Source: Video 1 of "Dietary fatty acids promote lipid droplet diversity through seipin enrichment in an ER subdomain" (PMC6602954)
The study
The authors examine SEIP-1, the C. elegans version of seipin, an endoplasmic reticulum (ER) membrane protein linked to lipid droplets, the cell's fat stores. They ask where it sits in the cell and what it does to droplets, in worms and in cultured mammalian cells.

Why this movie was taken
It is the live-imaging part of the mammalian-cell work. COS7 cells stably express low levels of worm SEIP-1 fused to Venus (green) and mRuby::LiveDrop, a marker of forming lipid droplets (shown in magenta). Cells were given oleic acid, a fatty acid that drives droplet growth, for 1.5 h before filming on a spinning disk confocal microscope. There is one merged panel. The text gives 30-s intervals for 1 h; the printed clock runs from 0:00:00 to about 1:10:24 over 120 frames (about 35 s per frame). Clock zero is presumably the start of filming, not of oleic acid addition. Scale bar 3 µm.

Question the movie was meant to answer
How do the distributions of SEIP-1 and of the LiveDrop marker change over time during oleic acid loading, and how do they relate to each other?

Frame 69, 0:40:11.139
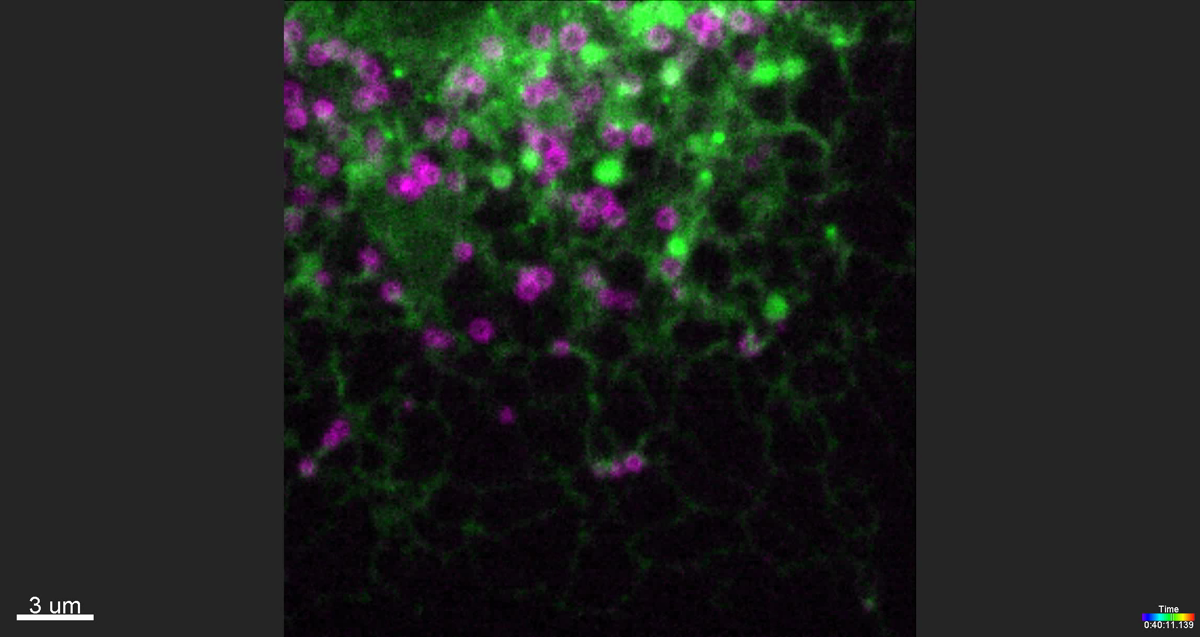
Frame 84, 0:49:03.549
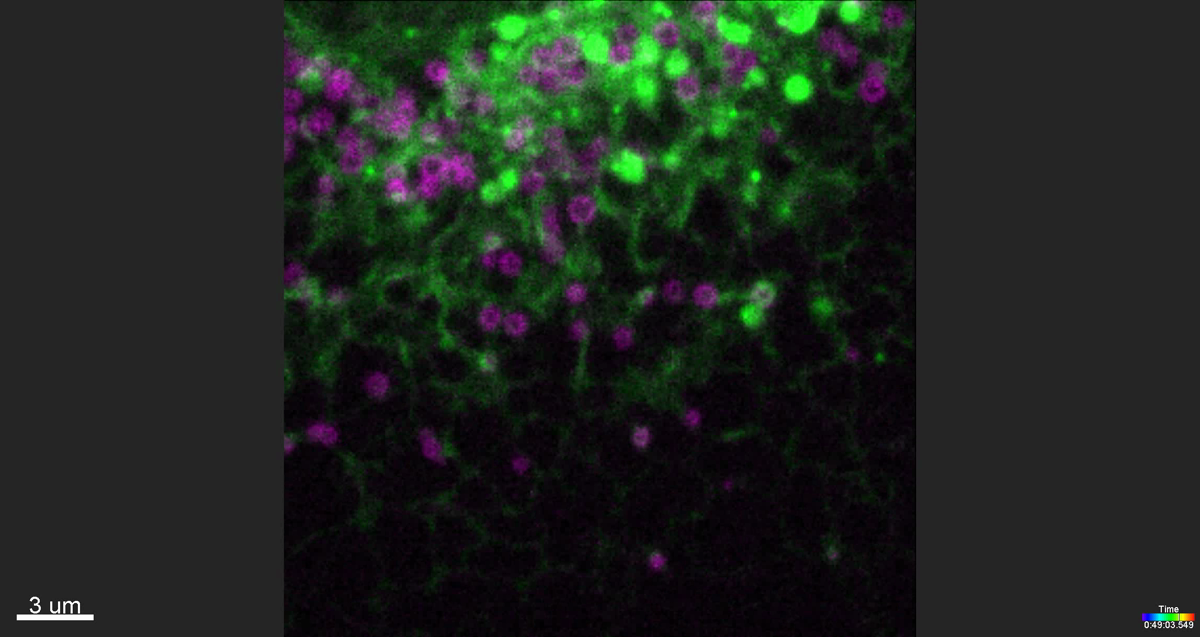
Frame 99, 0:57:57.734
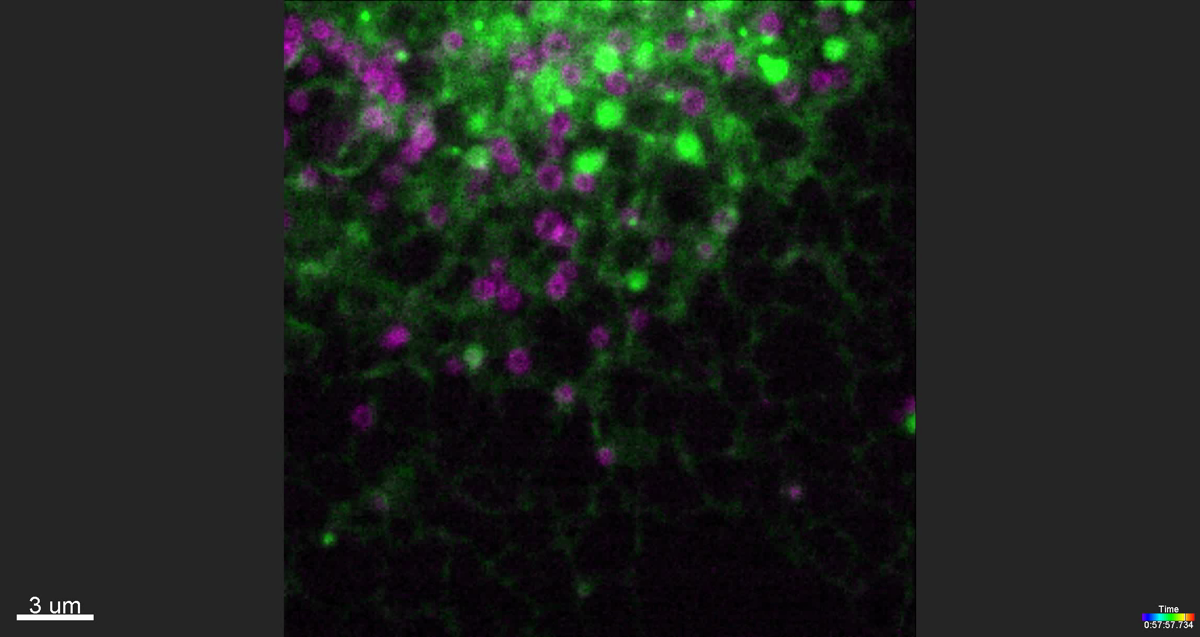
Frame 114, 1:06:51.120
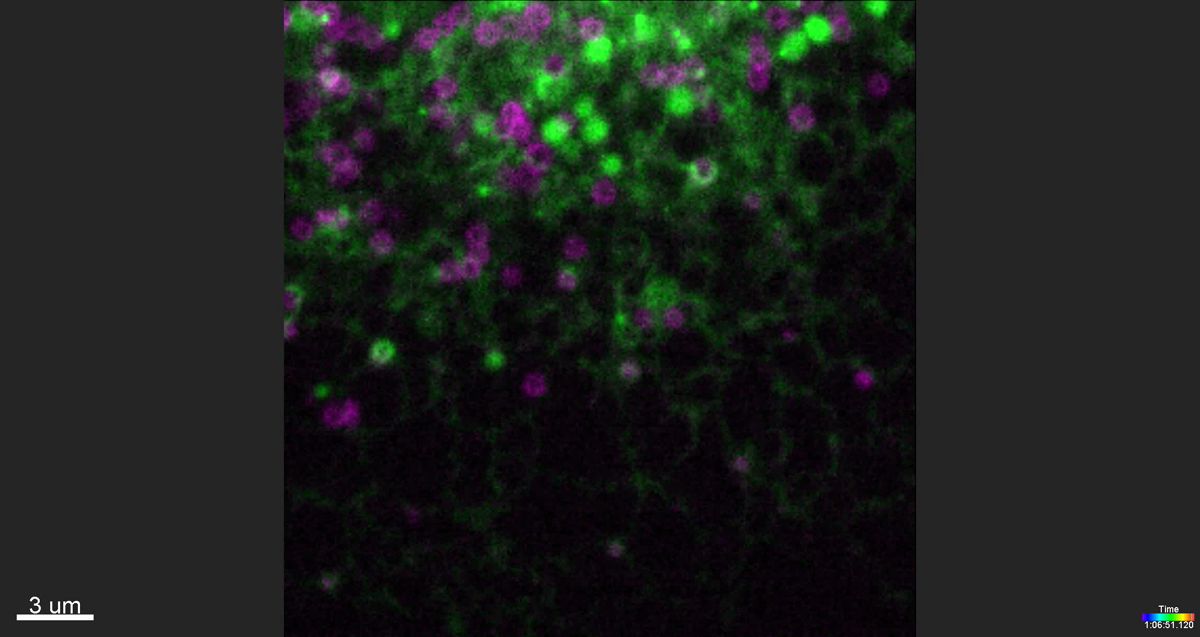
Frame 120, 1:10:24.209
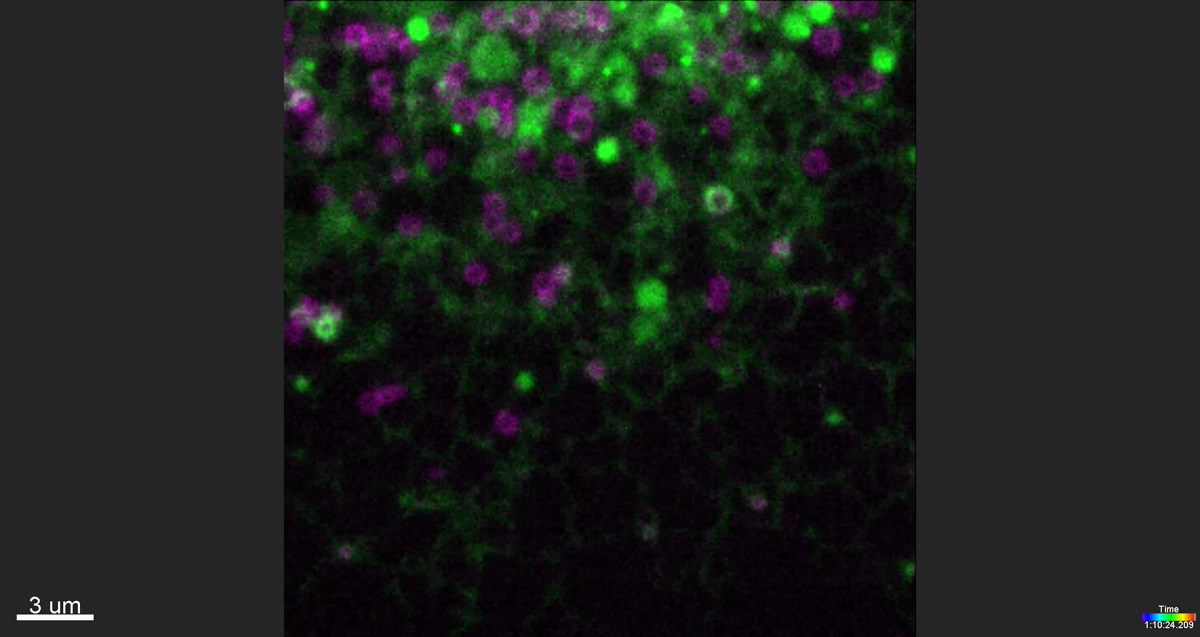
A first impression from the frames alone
SEIP-1 coverage goes from a tubule-linked cap to an open crescent to a closed ring. Seen: at frame 89 the focus sits at the end of a SEIP-1-rich tubule; at 92 and 96 SEIP-1 forms a bright one-sided crescent with a gap; by 106-109 the ring is nearly closed. At frame 96 a second small droplet also has a crescent on one side. Inference: ER enriched in SEIP-1 may wrap a droplet progressively from a tubule contact, rather than SEIP-1 arriving evenly on the monolayer. Rotation or tilt of a fixed cap could imitate this.

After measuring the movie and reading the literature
A lopsided seipin cap gives way to a ring
On one of three tracked fat droplets, the worm seipin protein often looks like a one-sided cap that faces changing directions and later looks like a brighter, more even (though not perfectly even) ring, but a slow wrapping from one end was not seen and turning of the cap is not excluded.

Seipin is an ER protein that helps fat droplets grow. In this COS7 cell given oleic acid, the first reader saw worm SEIP-1 on one droplet go from a tubule-linked cap to a crescent to a ring, and proposed that ER wraps the droplet step by step. Three tests the claim needs cannot be run here: an ER marker, 3D coverage, and a repeat in a comparable movie (0 of 2 others is a fair test).

The pictures themselves are real. In green alone the droplet carries a blob joined to a tubule at frames 89-90, a cap at 92, an open crescent at 96 and a ring from 97. A ring fit checked on phantoms scores it 0.90 at 96 and 0.18 at 97. By this score, 20 of 27 frames up to 96 are lopsided, against 1 of 22 later.

Other measurements weaken the sequence. Counting only frames where a lopsided ring clearly fits better gives 8 of 21 early and 5 of 22 late. Late rings still exceed the limit for even phantoms in 13 of 22 frames. Near-rings occur at 87-88, before the best crescents, and the bright side jumps around the droplet. Asymmetry does not drift within either period, and the split at 96-97 was chosen after looking. Crescent 96 and ring 97 contain equal green, so turning could make that change. Yet SEIP-1 on this droplet does rise about threefold from frames 64-72 to the end, with LiveDrop flat.

The best account, about 60%, is a partial SEIP-1 cap that reorients while gaining protein. Whether it ever completes is open; 1 of 3 tracked droplets ends with a more even ring. The neighbour's crescent at 96 is real, but it and a third droplet keep showing open views. Channel lag is unlikely, although weak shared offsets between droplets remain.

The source paper already plots this same droplet as cage maturation (Fig. 3b), distinguishes full and partial cages with little recovery after bleaching, and shows one-sided SEIP-1 deposits with ER extensions by serial EM. The nearest other paper that I opened, PMC5035145, shows seipin foci meeting and stabilising nascent droplets, not shells. What is left as new is the angular time course of one droplet, near the resolution limit: a small refinement of a known process, not evidence of wrapping.

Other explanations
(1) Cap of fixed coverage that tumbles and is later held face-on: fits the jumps and the equal signal at 96-97; against it, A stays at or below about 0.5 in 21 of 22 late frames while the droplet travels, and green rises from about 39,000 to mostly 50,000-74,000 (more protein need not mean more coverage). About 20%. (2) Progressive wrapping out from the tubule contact during 89-106, as first proposed: fits the end states and rising green; against it, near-rings at 87-88, direction jumps, no trend within periods. About 8%. (3) Resolution and brightness: patchy coverage throughout, with more signal and a slightly larger radius (fitted 6 to 7 px, about 40 nm) making the ring visible; fits the 8/21 v 5/22 count; cannot by itself make the open crescent at 96, and the A contrast persists with radius fixed (23/27 v 1/22). About 9%, and probably a contributor. (4) Channel lag, misregistration, focus or track swap: the crescent is open in green alone, and the track looks continuous through 96-98; weak shared offsets remain. About 3%.

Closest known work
Nearest: PMC6602954 (source; opened) - same droplet shown as cage maturation, full and partial cages, one-sided SEIP-1 on ER by EM. Left as new: only the angular time course of one droplet. PMC5035145 (opened at passages): seipin foci run along ER, meet LiveDrop puncta that then stabilise and grow; foci, not shells. PMC9015696 (opened at passages): SEIP-1 rings or cages in worm oocytes and embryos; no assembly sequence seen in those passages. PMC6063926, PMC6063905 (abstracts only): droplets form at Pex30/seipin ER subdomains in yeast. PMC8930772 (abstract only): seipin 'cage' as a molecular oligomer, a different scale.

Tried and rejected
Automatic peak tracking jumped to neighbours at 70-80, 102 and 112-120 and was replaced by hand seeds. A first coverage measure (angles above half maximum) saturated at 1.0 in most frames because the centre was drawn to the green peak; replaced by a ring fit with free centre and phantoms. A slow nonlinear fit gave no output. Droplet C's track includes misses (91, 99, 103, 114), so it is qualitative. Velocity-linked lag was tested without a significant result. My earlier claim of a switch within one frame was withdrawn: the split was chosen afterwards, late rings are still uneven in 13 of 22 frames, and the fit-improvement count does not support it.

